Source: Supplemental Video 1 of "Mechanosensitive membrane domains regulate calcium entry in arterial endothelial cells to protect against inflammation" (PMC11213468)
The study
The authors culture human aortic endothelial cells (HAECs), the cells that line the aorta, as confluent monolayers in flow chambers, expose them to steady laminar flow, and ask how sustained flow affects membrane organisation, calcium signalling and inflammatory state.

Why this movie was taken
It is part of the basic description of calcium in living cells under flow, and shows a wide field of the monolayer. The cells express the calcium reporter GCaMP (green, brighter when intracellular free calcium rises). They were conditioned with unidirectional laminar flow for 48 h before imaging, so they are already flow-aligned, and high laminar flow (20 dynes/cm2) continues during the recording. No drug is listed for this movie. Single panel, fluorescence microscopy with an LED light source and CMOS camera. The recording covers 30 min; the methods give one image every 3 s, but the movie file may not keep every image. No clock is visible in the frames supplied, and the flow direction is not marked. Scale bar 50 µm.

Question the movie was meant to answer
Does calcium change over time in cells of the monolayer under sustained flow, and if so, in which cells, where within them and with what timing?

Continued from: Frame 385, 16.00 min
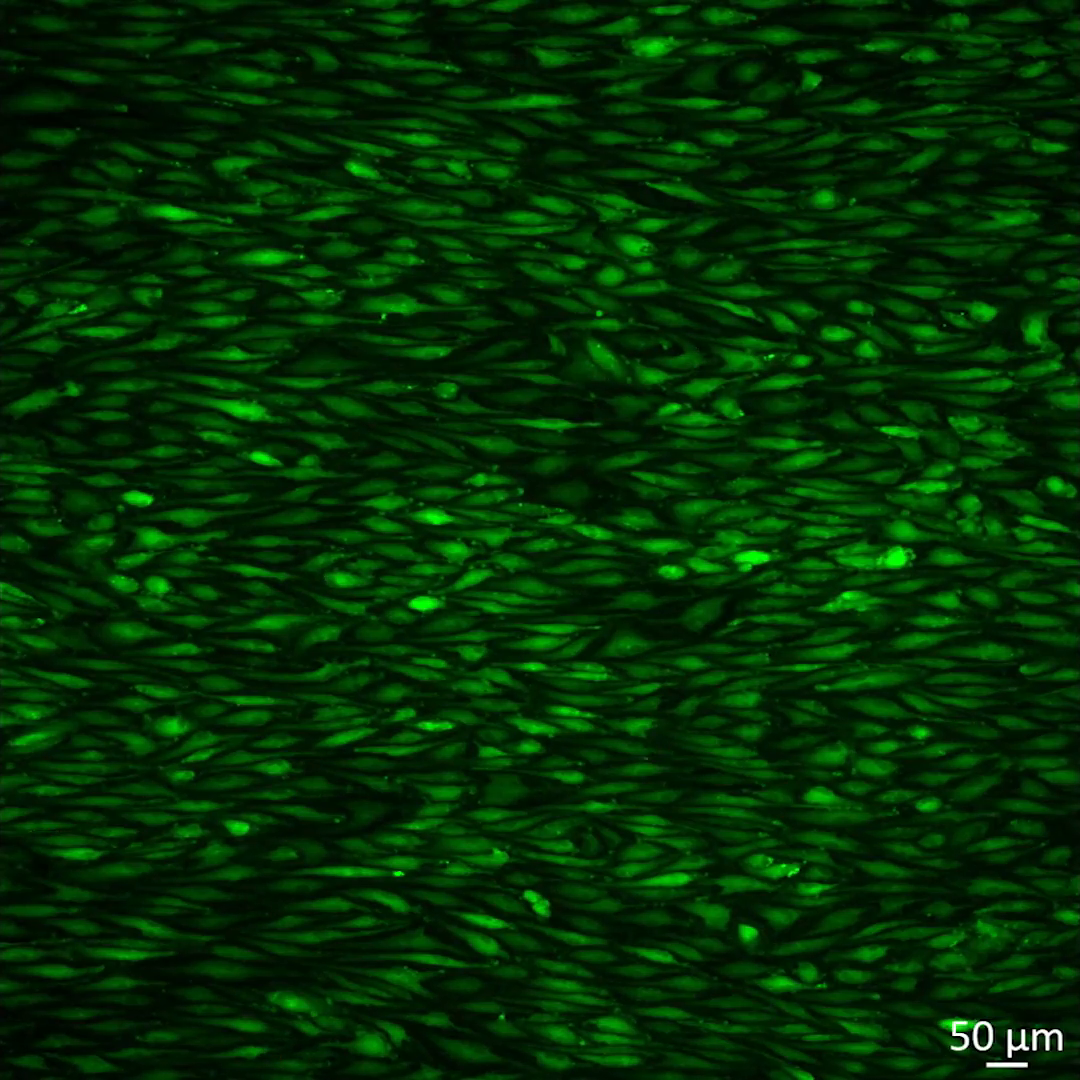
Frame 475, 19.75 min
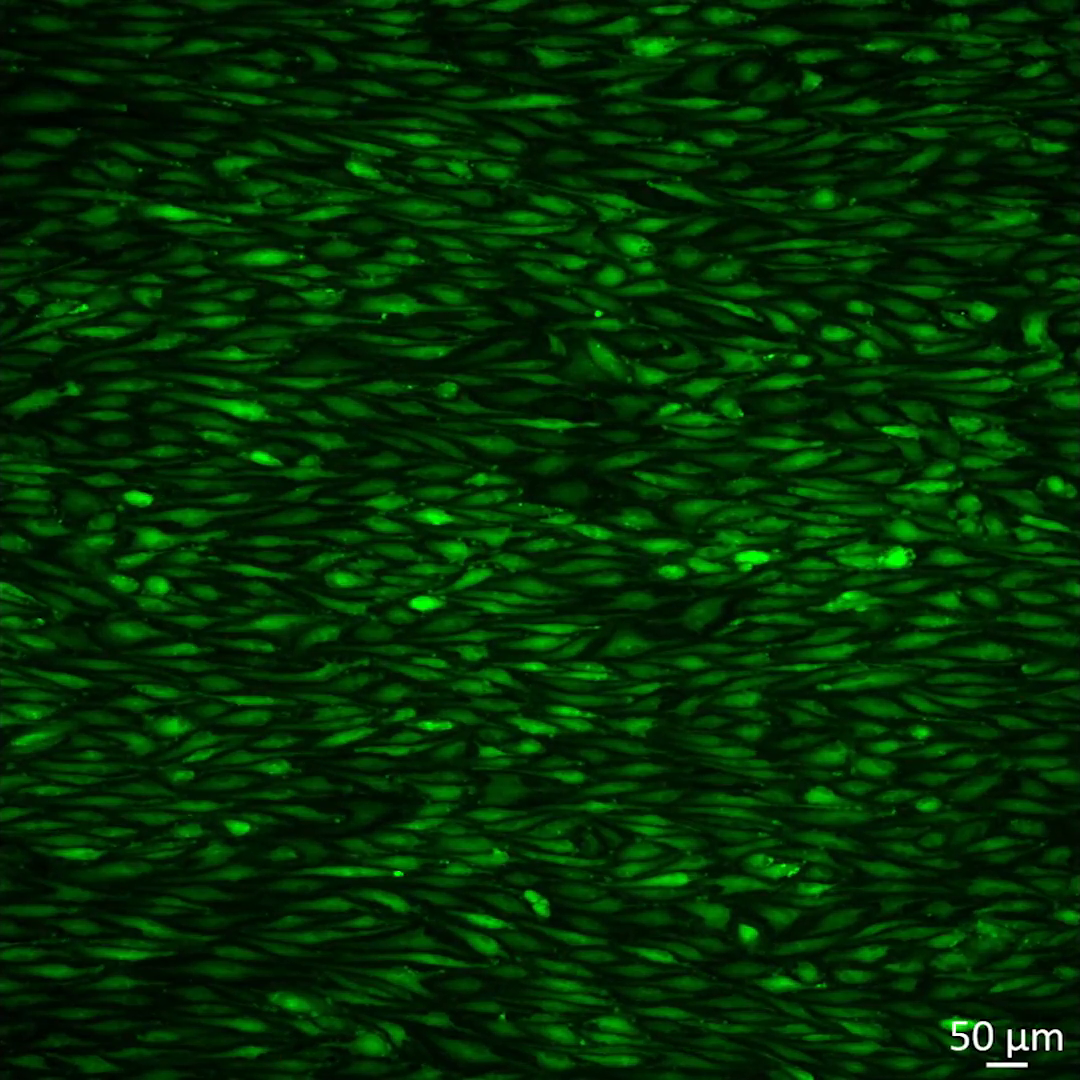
Sparse, asynchronous calcium bursts at cell ends go on under constant shear, about 93 signals at some 70 sites between 16.25 and 19.75 min, three quarters of them places that had already fired. The upper-half end that began its run at 10.50 min fires at 16.75, 17.50 and 18.25–18.50 min. Another end farther right in the upper half fires at 17.00 and 19.50 min. Repeated use of the same spots suggests that a minority of cells holds a local set of channels or stores ready, while most bodies, including the bright rounder cells, keep pumping calcium to a level baseline.

The compact spot just above the centre is a different matter. It is already bright at 16.00 min and, apart from a dip around 18.50 min, never returns to the faint level it had at the start. A transient cleared by pumps should not build up like this, so a vesicle, a bleb or attached material gathering fluorescence is more likely, even if brief calcium rises ride on it.

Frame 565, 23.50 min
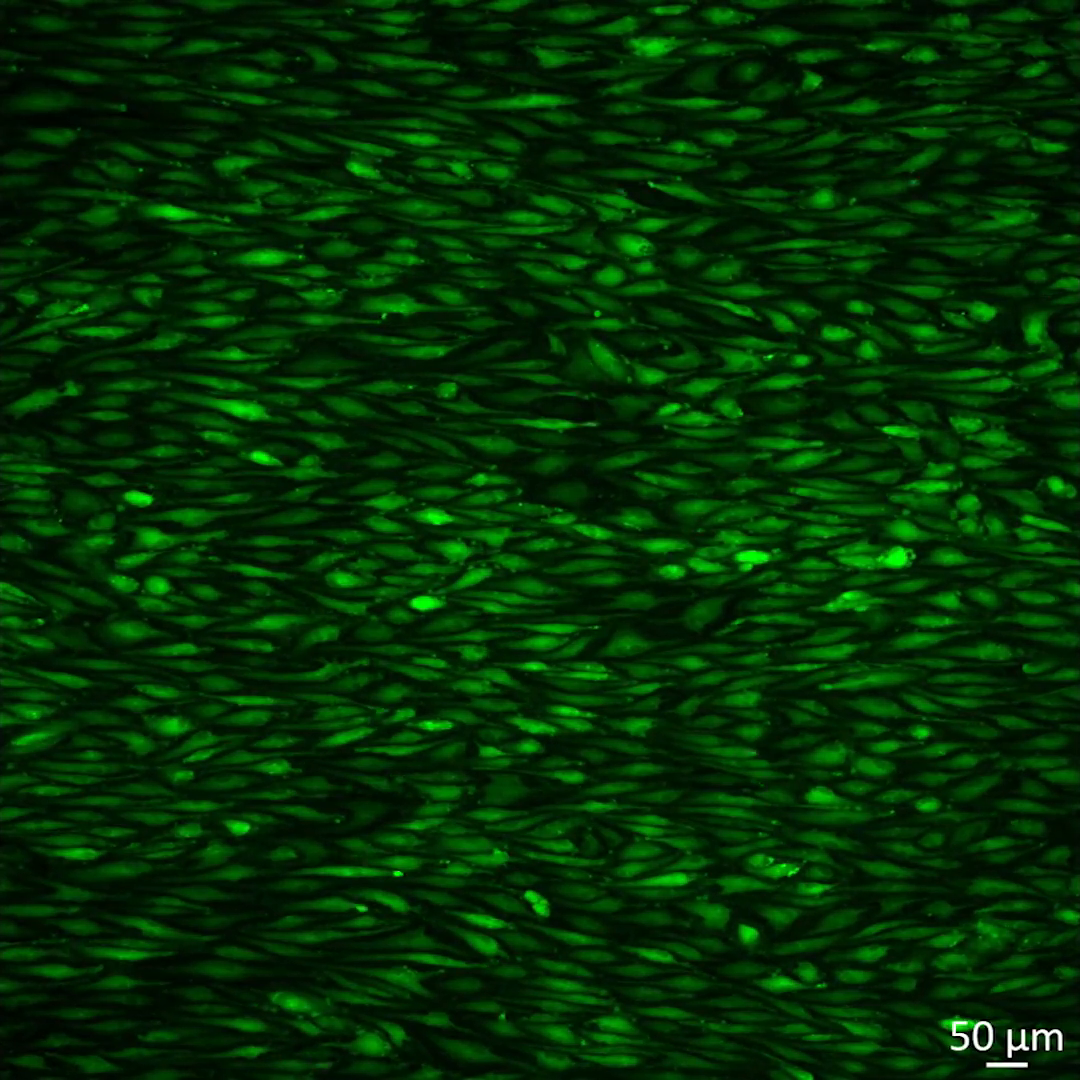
Cell ends continue to fire brief, isolated calcium signals, about 90 at some 69 sites between 20.00 and 23.50 min. At 21.00 min one streak, left of centre and below mid-sheet, brightens to over three times baseline along about 50 µm of a narrow cell. It is absent 15 s before and after, so it lasted less than 30 seconds. This is the first signal seen there, so intense events also occur in cells silent until now.

A tip lower in the left half lights weakly at 22.25 min and strongly at 23.50 min, and the end beside the dim cell in the upper half fires at 20.50 and 23.50 min. A narrow strip in the lower right fires three times between 20.25 and 22.25 min, again without its neighbours. Such streaks are longer than the usual 15 µm but stay within one cell, as expected if entry or release is locally amplified and then cleared by pumps. Many sites fire repeatedly from one unmoved place, so attached debris explains few of them. The persistent spot above centre stays bright for the first minute, then dims but remains.

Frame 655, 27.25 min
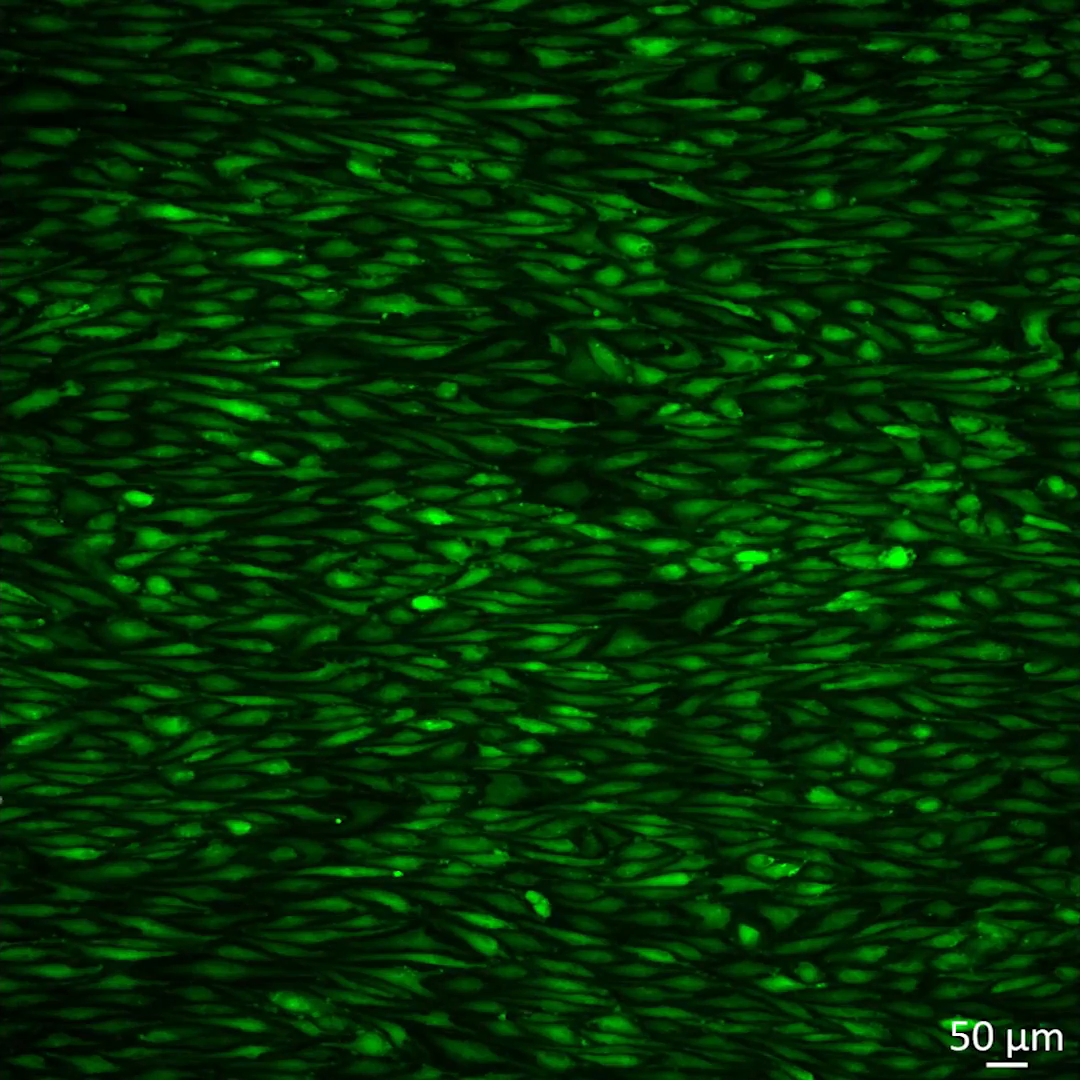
Local calcium bursts continue at scattered cell ends, about 72 at some 58 sites between 23.75 and 27.25 min, most of them places used before. The streak at the tip in the lower left half is gone 15 s after 23.50 min, so its calcium was cleared within two pictures. At 27.25 min a tapered end in the upper left brightens to more than double its baseline. The same end also fired at 24.25 min and three times earlier, which supports a calcium source fixed in that cell. Another upper-half end fires at 24.75 and 25.75 min, close to its usual one-minute spacing.

A compact dot lower in the left half is lit in every picture from 26.75 to 27.25 min. It also flared in the first minute and a half and stays faintly visible between, so it lasts longer than the typical burst and could be a vesicle or bleb as well as calcium. The spot above centre flares at 25.25–25.50 min over a level that never clears. Cell bodies mostly stay level, including the bright rounder ones, and no wave appears.

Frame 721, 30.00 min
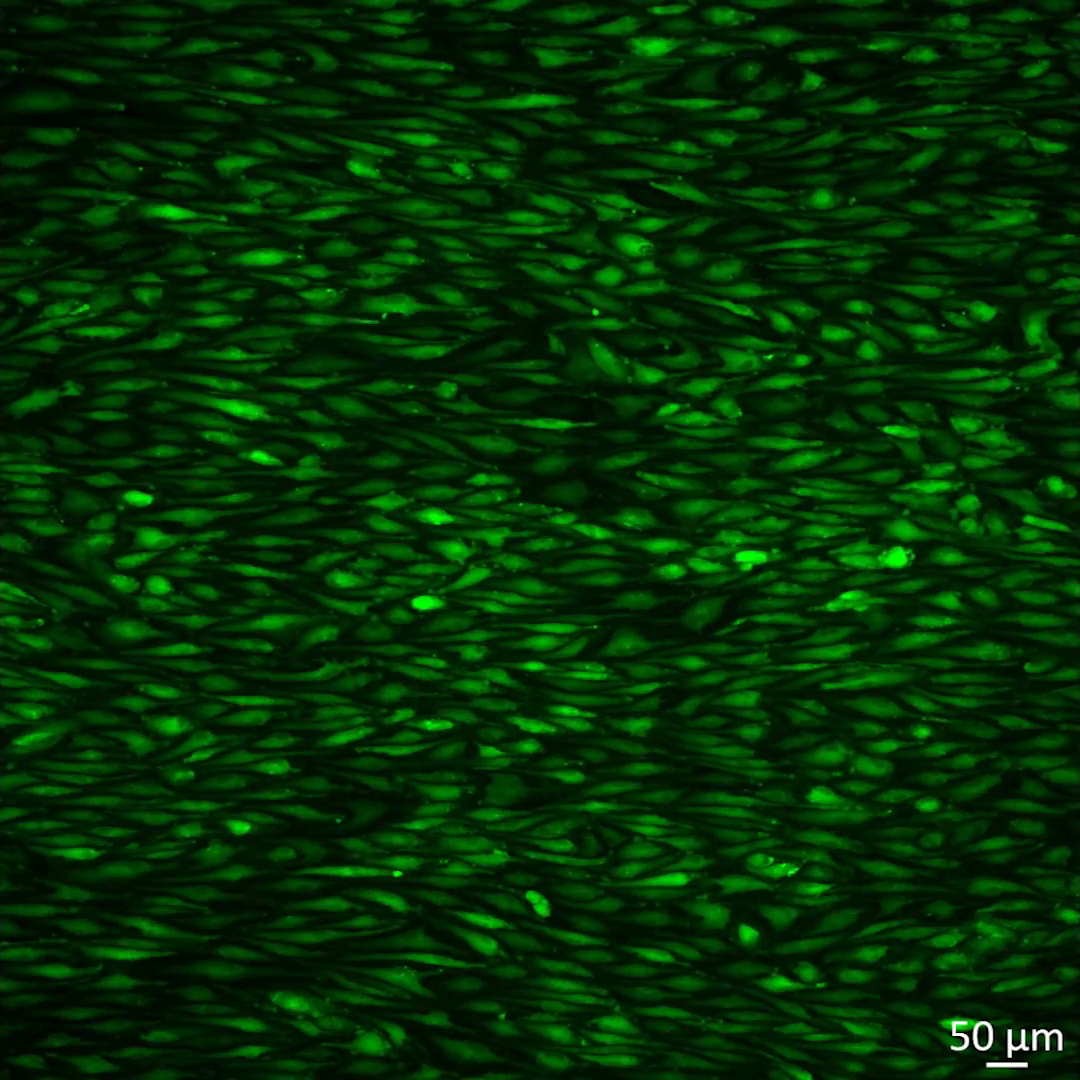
The monolayer ends the recording as it has behaved throughout: most cell bodies hold a level baseline, while single narrow ends fire brief calcium signals, about 44 at some 35 sites between 27.50 and 30.00 min. The upper-left end that lit at 27.25 min is dark at 27.50 min, so pumps cleared it within two pictures. A streak left of and above centre appears at 28.50 min, and its site had not fired before. The thin strip at 30.00 min, beside a persistent bright spot in the upper left half, is the seventh signal there, the first at 3.50 min. Its decay is not recorded.

The compact dot lower in the left half stays lit to 27.75 min and has faded by 28.00 min, over a minute in all. The spot above centre flares again around 28.50 and 28.75 min on a lasting glow, so it remains poor evidence for calcium alone.

Cells adapted to 48 h of flow thus neither fall silent nor act together: they signal in unsynchronised, largely end-confined bursts that recur at favoured sites. More active ends face one way than the other, but the unmarked flow leaves open whether these are downstream.

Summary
These aortic endothelial cells, adapted to flow for 48 h, hold most cell bodies at a level calcium baseline while single narrow cell ends keep firing brief local signals under constant shear. At least 650 such signals arise at about 220 sites in 30 min, some five in any one picture, and the pace changes little from start to end. A typical signal is about 15 µm long, a few reach 40–50 µm, and most are gone 15 s later. About half of the sites fire more than once, the busiest 21 times at a median spacing of one minute. One end near the middle of the left half fires at 0.75, 2.75, 5.25 and 23.50 min.

Entry or ER release is probably confined to one end of the cell and cleared by buffers and pumps. Piezo1, TRPV4, P2X4 and ER stores are known candidates, but the movie identifies none. Larger rises are rarer: one spindle lifts along about 90 µm at 1.00 min, one cell doubles over much of its body at 8.00 min, and one broad cell rises repeatedly. No wave crosses the sheet. The uniform 20% step at 0.25 min is an imaging change.

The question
Yes: calcium changes under sustained flow, locally and without synchrony. Signals map to roughly one in five cells. Where: mostly at narrow ends, with a bias to one side. Of 167 sites that could be placed along a cell, 80 lie in the last fifth at one end and 30 in the opposite fifth. Flow is unmarked here, but in the paper's higher-magnification recordings the marked downstream end faces the same way and carries most of the signals, so the favoured end is probably downstream.

Timing: independent repeats, often one to three minutes apart at active sites. The picture is renewed only every 15 s, so true duration, onset and spread within a cell are unresolved, and many signals must be missed. Return to the same unmoved ends argues against debris for most of them. This movie has no static control. In a companion recording of one cell, such end signals stop during 30 min without flow and return when flow resumes, which suggests dependence on flow.

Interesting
1. Some ends fire in runs: the one beside a very dim cell in the upper half is silent until 10.50 min, then fires 15 times by 24.50 min. Store refilling or channel recovery could set the spacing; this is a guess. Image at one picture per second, then block SERCA or chelate external calcium.

2. A spot just above the centre brightens gradually from about 5 min to several times its starting level and never clears, with flares near 19.75, 25.25 and 28.50–28.75 min. A vesicle, bleb or attached material fits better than repeated calcium bursts alone. Confidence is moderate. Add a calcium-insensitive membrane marker.

3. A few bright cells slowly round up: one in the lower sheet near the midline shortens from about 45 to 39 µm and widens from 13 to 17 µm, mostly by 20 min. Detachment, death or division are guesses. Add nuclear, caspase and membrane dyes.

4. A pale, curved cell left of centre, below mid-sheet, has a smooth edge early and a comb of short spikes by 19.75 min, still there at 30.00. Retraction leaving fibres or new protrusions would both fit. Confidence is low to moderate. Image actin and VE-cadherin at higher magnification.

